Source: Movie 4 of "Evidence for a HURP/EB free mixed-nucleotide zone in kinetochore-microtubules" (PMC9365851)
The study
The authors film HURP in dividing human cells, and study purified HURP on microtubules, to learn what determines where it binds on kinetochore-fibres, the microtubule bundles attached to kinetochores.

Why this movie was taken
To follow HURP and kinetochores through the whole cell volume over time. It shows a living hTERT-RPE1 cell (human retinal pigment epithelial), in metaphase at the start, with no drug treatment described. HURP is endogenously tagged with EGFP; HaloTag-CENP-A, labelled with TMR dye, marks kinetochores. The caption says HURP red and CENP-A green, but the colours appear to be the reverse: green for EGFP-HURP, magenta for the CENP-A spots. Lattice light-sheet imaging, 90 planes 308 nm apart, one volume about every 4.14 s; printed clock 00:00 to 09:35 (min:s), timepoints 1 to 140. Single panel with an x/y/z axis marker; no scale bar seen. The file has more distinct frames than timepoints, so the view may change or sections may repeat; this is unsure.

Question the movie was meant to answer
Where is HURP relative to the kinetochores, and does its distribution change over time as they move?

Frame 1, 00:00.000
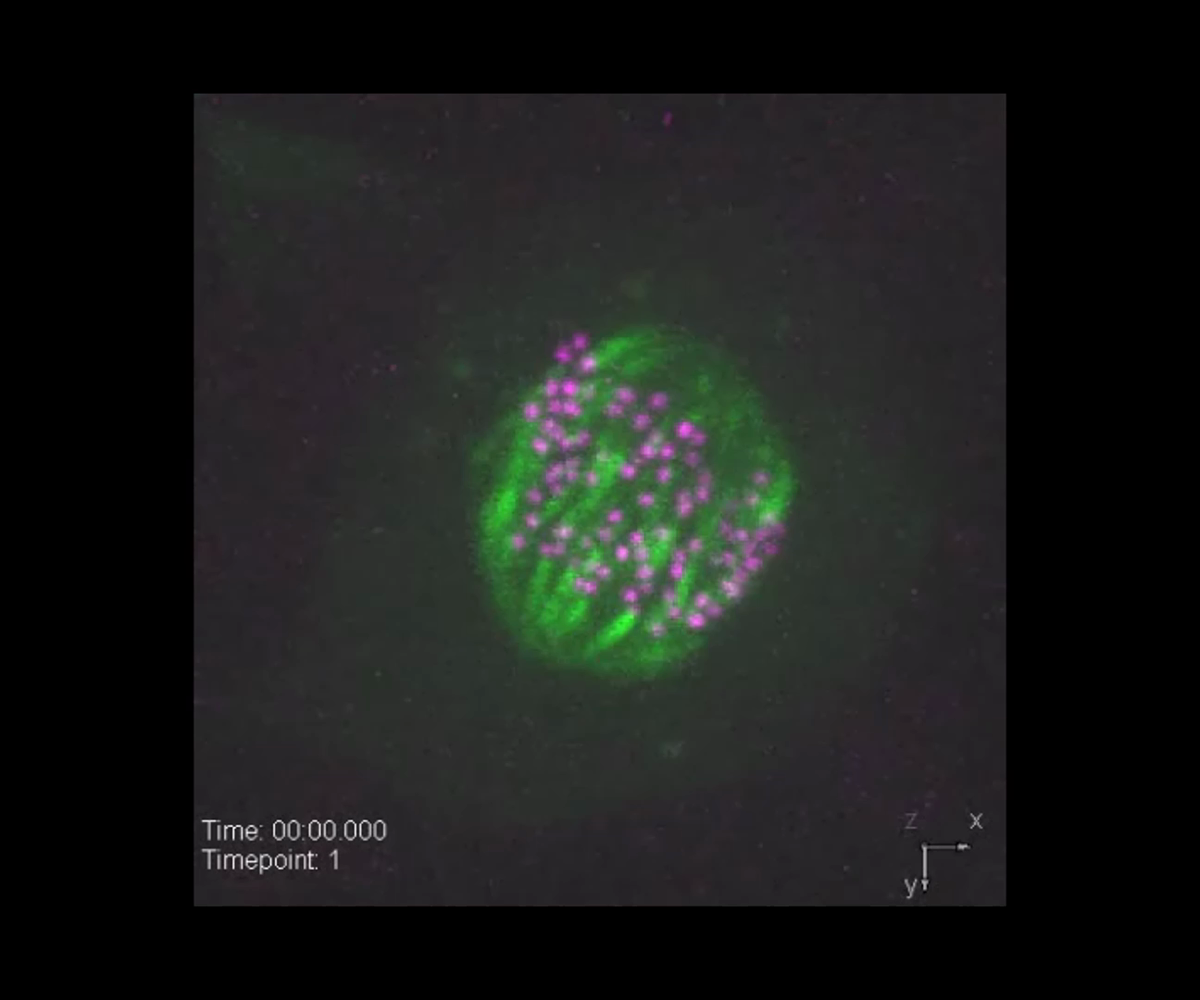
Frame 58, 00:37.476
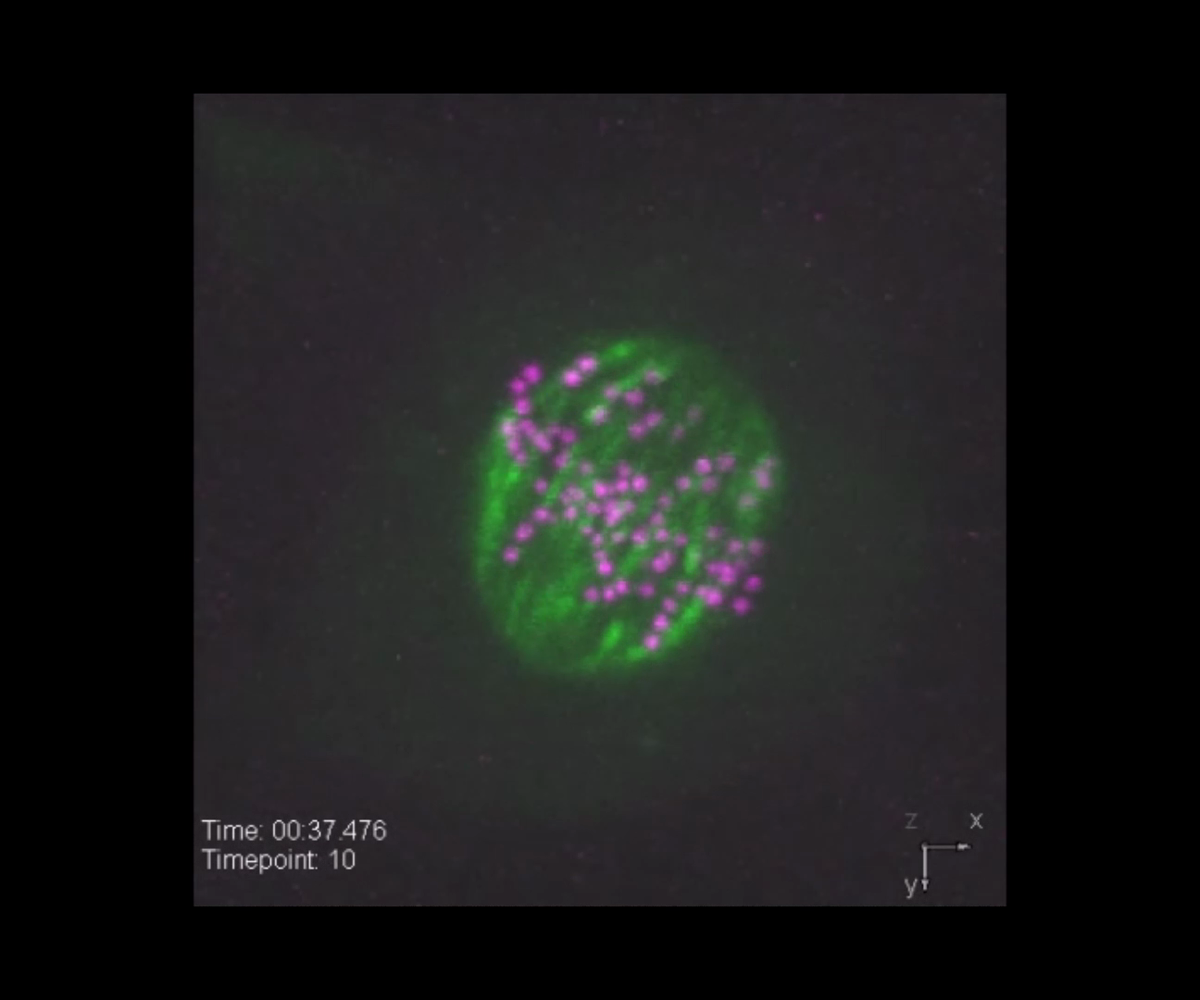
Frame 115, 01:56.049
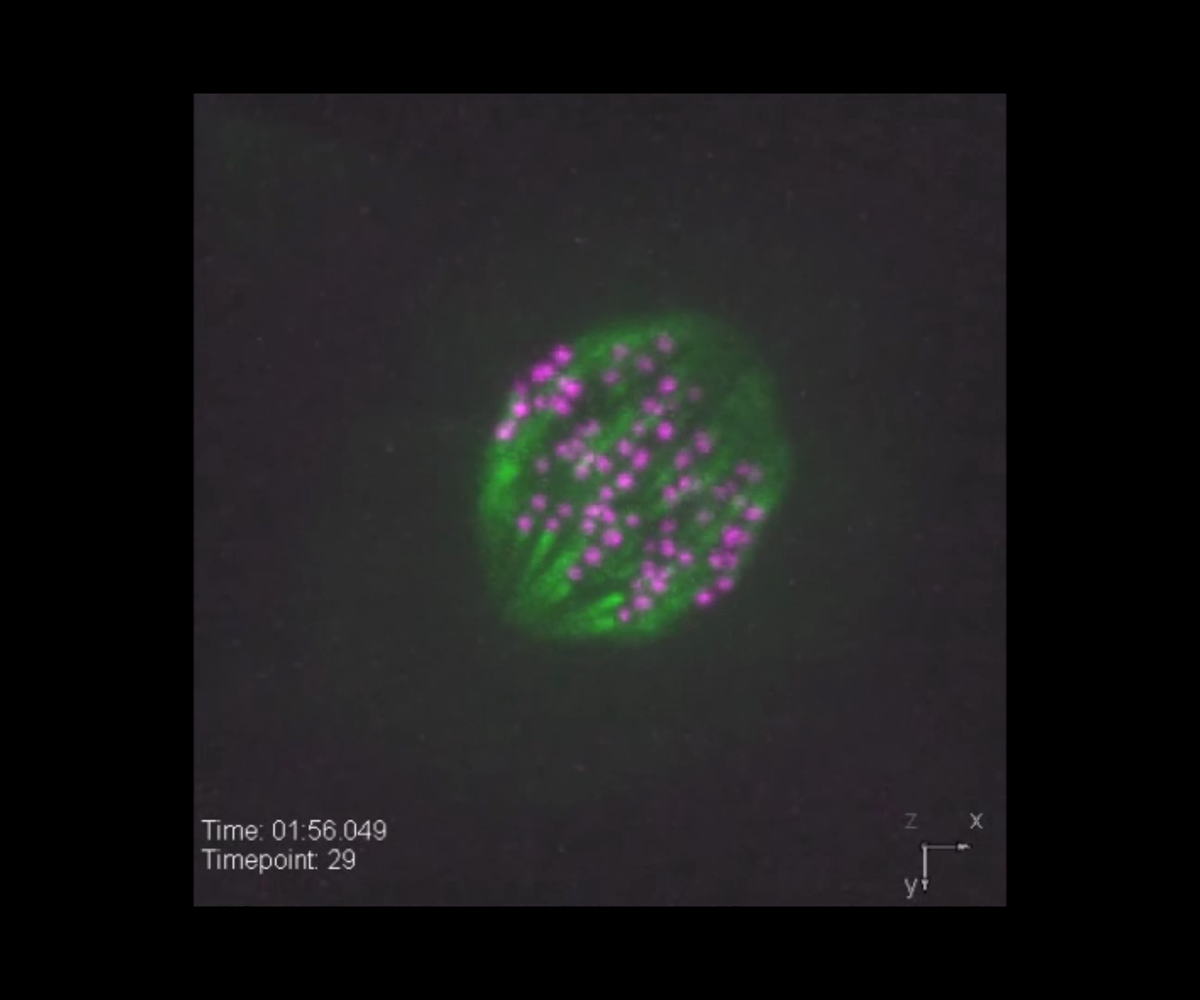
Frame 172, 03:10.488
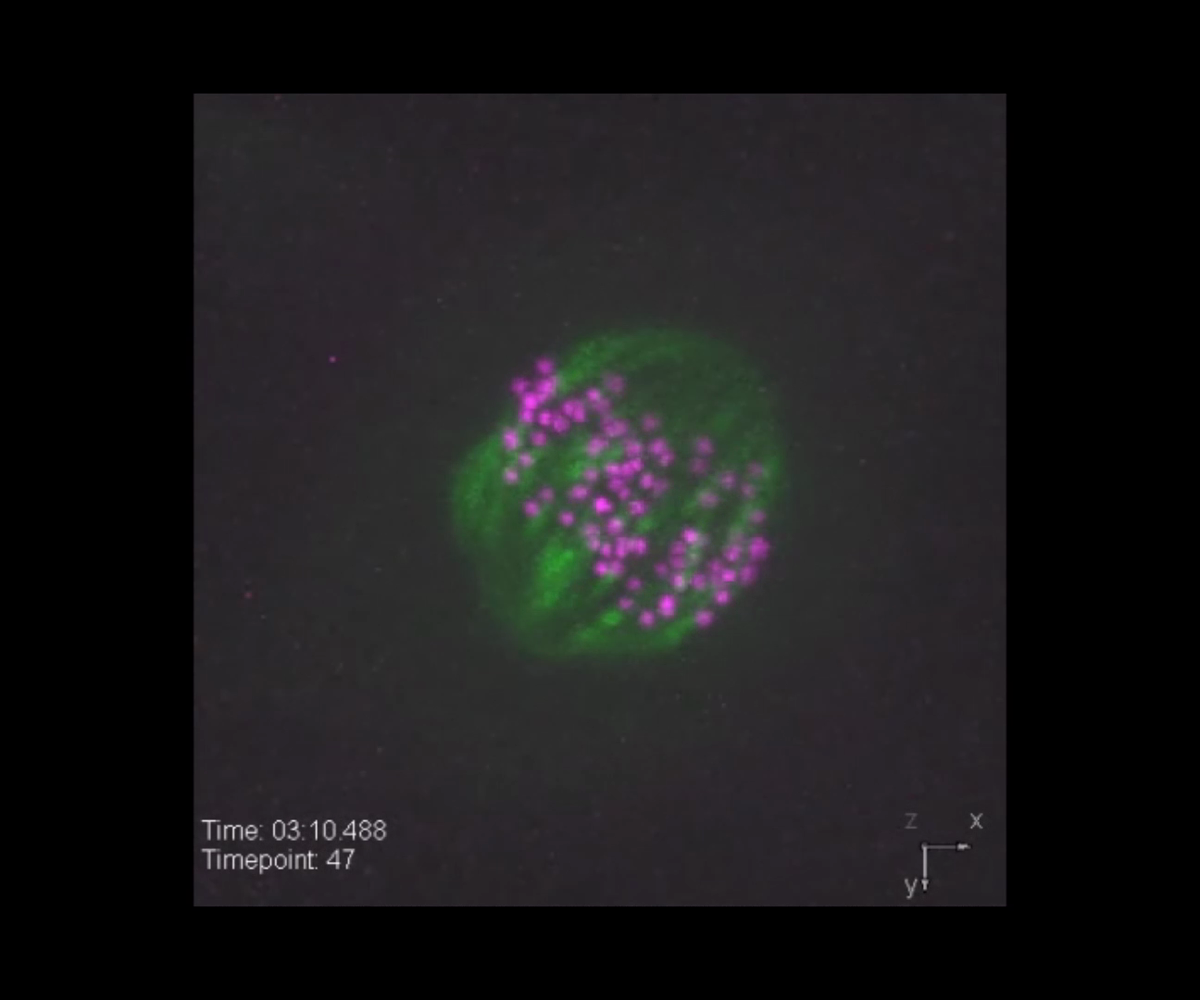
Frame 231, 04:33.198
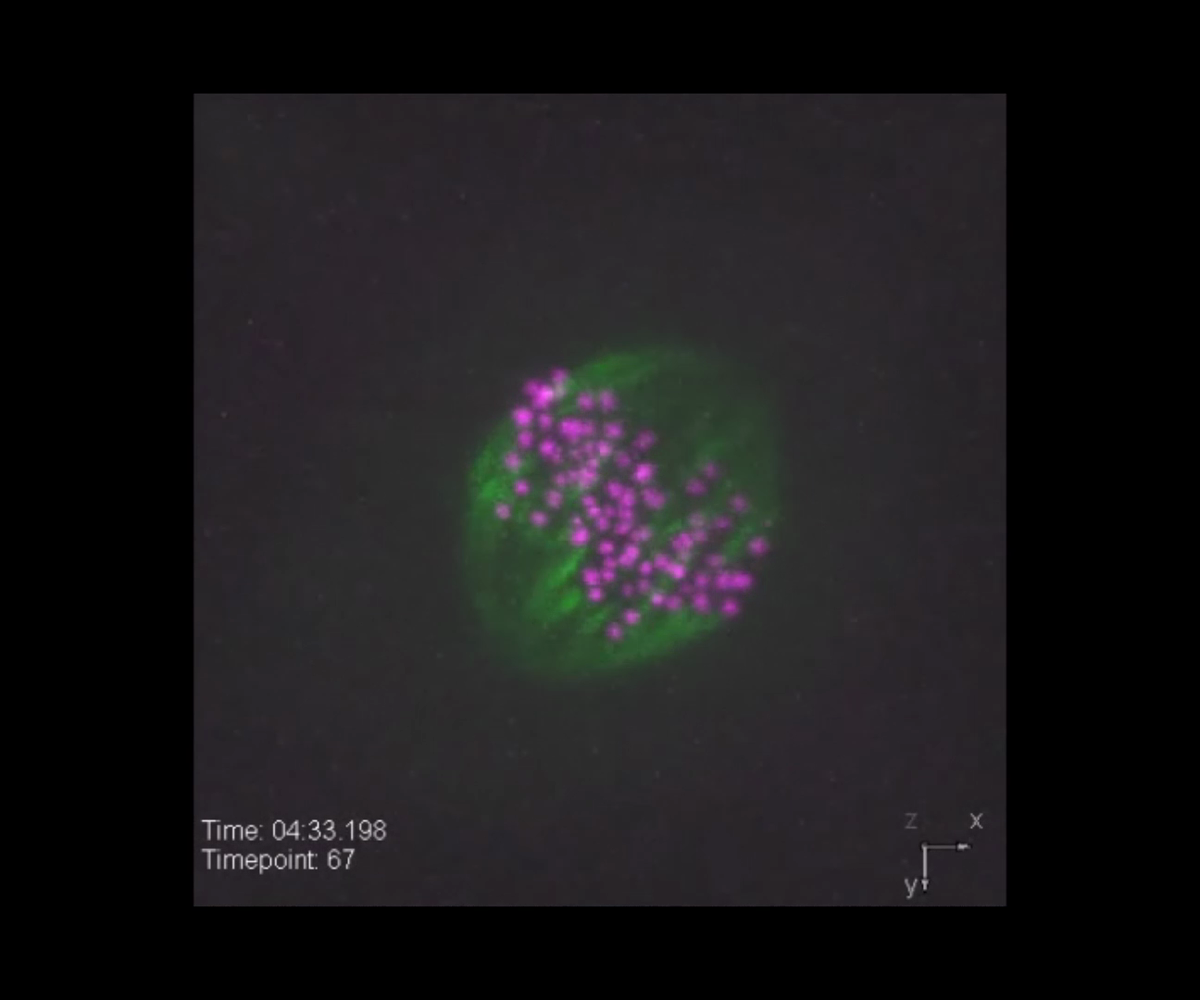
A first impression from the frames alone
HURP lies close behind kinetochores moving poleward but is weak near those moving away from their pole. Frames, averaged over followed pairs as in note 4: HURP is concentrated just behind poleward-moving kinetochores. Behind those moving away, the near part of the fibre is relatively weaker and the signal flatter. Knowledge: poleward movement accompanies plus-end shrinkage and anti-poleward movement accompanies growth. Inference: HURP may avoid newly added lattice, perhaps because it binds GDP lattice better than a GTP-like cap, or because binding is slow compared with growth. A gap could then record how long a fibre has been growing. A passive delay and recognition of lattice state predict different gap dynamics at reversals. Overlap in depth hides the gap at most single kinetochores.

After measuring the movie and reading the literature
HURP leaves gaps on growing kinetochore fibres
In one filmed cell, the protein HURP was weaker just behind chromosomes moving away from their pole and switched sides after they reversed in 13 of 15 trackable pairs, which is already the main published result of the source paper.

When paired chromosomes oscillate at metaphase, one sister is pulled poleward as its fibre shortens while the other trails on a lengthening fibre. The first reader saw HURP close behind the poleward sister and sparse behind the trailing one. I reduced the file to its 140 timepoints, tracked CENP-A, joined 35 probable sister pairs and read green outward from each kinetochore.

Sorting frames by direction alone gives only a weak effect. In the window I fixed first, 15 of 29 pairs have the expected sign; nearer the kinetochore it is 20-22 of 29, but those windows were chosen after seeing the profile. The lower-left emphasis failed, and zero-lag correlation with velocity does not beat a pair-swap null.

Aligning on reversals is much more convincing. HURP is low near the kinetochore that is about to lead, and the asymmetry flips 17-21 s after the switch (35 reversals). Where both windows exist, 13 of 15 pairs change in the predicted direction, in both the original and refined windows, outside the pair-swap null; farther along the fibre the change is opposite. So the observation holds in this one cell as a change at reversals, not as a gap at every kinetochore.

Of eight other movies I opened four. Single-pair strips in Movies 1 and 2 show the gap plainly. Whole-spindle tracking finds it in Movie 1 (7 of 8) and HeLa Movie 3 (5 of 5), is borderline in Movie 5 controls (9 of 12), and is null in Movie 2 (4 of 8) and parthenolide (3 of 6).

The mechanism is untested by these movies. It is the paper's own headline: Fig. 1 measures the gaps and Fig. 2 plots 3D-tracked profiles from 69 pairs aligned on switches. Purified HURP prefers GDP lattice and avoids GMPCPP and E254A lattice. The authors argue against slow binding because FRAP takes about 10 s while gaps last about 45 s. My 17-21 s flip leaves room for a kinetic contribution, but Figs 2D and 6C already show gradual refilling. The nucleotide state inside a living gap remains inferred, and gaps on single microtubules are about 150 nm, far smaller.

Verdict: real, reasonably interpreted, and fully reported in the source paper, PMC9365851. Nothing substantive is new.

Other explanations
1) Stationary HURP stripe crossed by moving kinetochores, about 5%. For: weak positive correlation with position (0.17 at zero lag), and the far-field change is opposite in sign, as expected if part of the stripe is left in place. Against: image-time shifts remove the positive difference. A stripe left behind during growth is also part of the authors' description, so this rival is not cleanly separated by my data.
2) Slow binding as main cause, about 12%. For: asymmetry follows velocity by 3-4 timepoints (0.25-0.26; best-lag pair-swap p=0.033) and side reversal takes 17-21 s, not far from the FRAP half-time of 10.08 s. Against: gaps last about 45 s. Reviewers noted that FRAP does not measure association. My data do not exclude it.
3) Tubulin tyrosination, about 2%. Authors see no wider gap with parthenolide; my parthenolide panel was null, 3 of 6 pairs, and cannot test it.
4) Exclusion by another protein, about 5%; Kif18A cannot share a tubulin dimer with HURP. Untested.
5) Projection, bleaching or display artefact, about 1% as cause of the sign: the pair-swap null and sister comparison control for shared changes. Overlap does reduce the size.

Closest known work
PMC9365851 (source, opened): the same observation, cell type, movie and explanation; it already did the reader's suggested checks (3D pairs aligned on switches, GDP vs GMPCPP, dynamic tips) and adds the mixed-nucleotide zone. Nothing substantive is left as new.
PMC11549086 (opened, keyword passages only): HURP structure and Kif18A; cites the source; passages read do not re-report the gap.
PMC4457160 (abstract only): EB3 at single kinetochores by movement direction; different protein.
PMC10361663 (abstract only): HURP FRAP, flux and Ser627 phosphorylation; different question.
PMC2761489 (abstract only): EB1 recognises tubulin nucleotide state; different protein.

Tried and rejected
Lower-left emphasis: not supported. Zero-lag velocity correlation: inside null. Direction-only comparison at 10-30 and 15-30 px: 15 and 14 of 29 pairs, not significant. Speed dose response: near/far is 1.03-1.09 for fast anti-poleward and 1.20-1.36 for poleward, but near-static kinetochores are already 1.36. Movie 1 and 2 strip averages: annotation arrows corrupted tracked positions, so the numbers (143 vs 98; 160 vs 123; only 70% and 64% of frames in the expected order) are not used as evidence. Movie 2 whole spindle 4 of 8 and parthenolide 3 of 6: null, few pairs, gamma-adjusted or saturated display in Movie 2; reported as failures to detect. Gap length in micrometres and tilt correction: not possible in a 90-plane projection without scale bar.

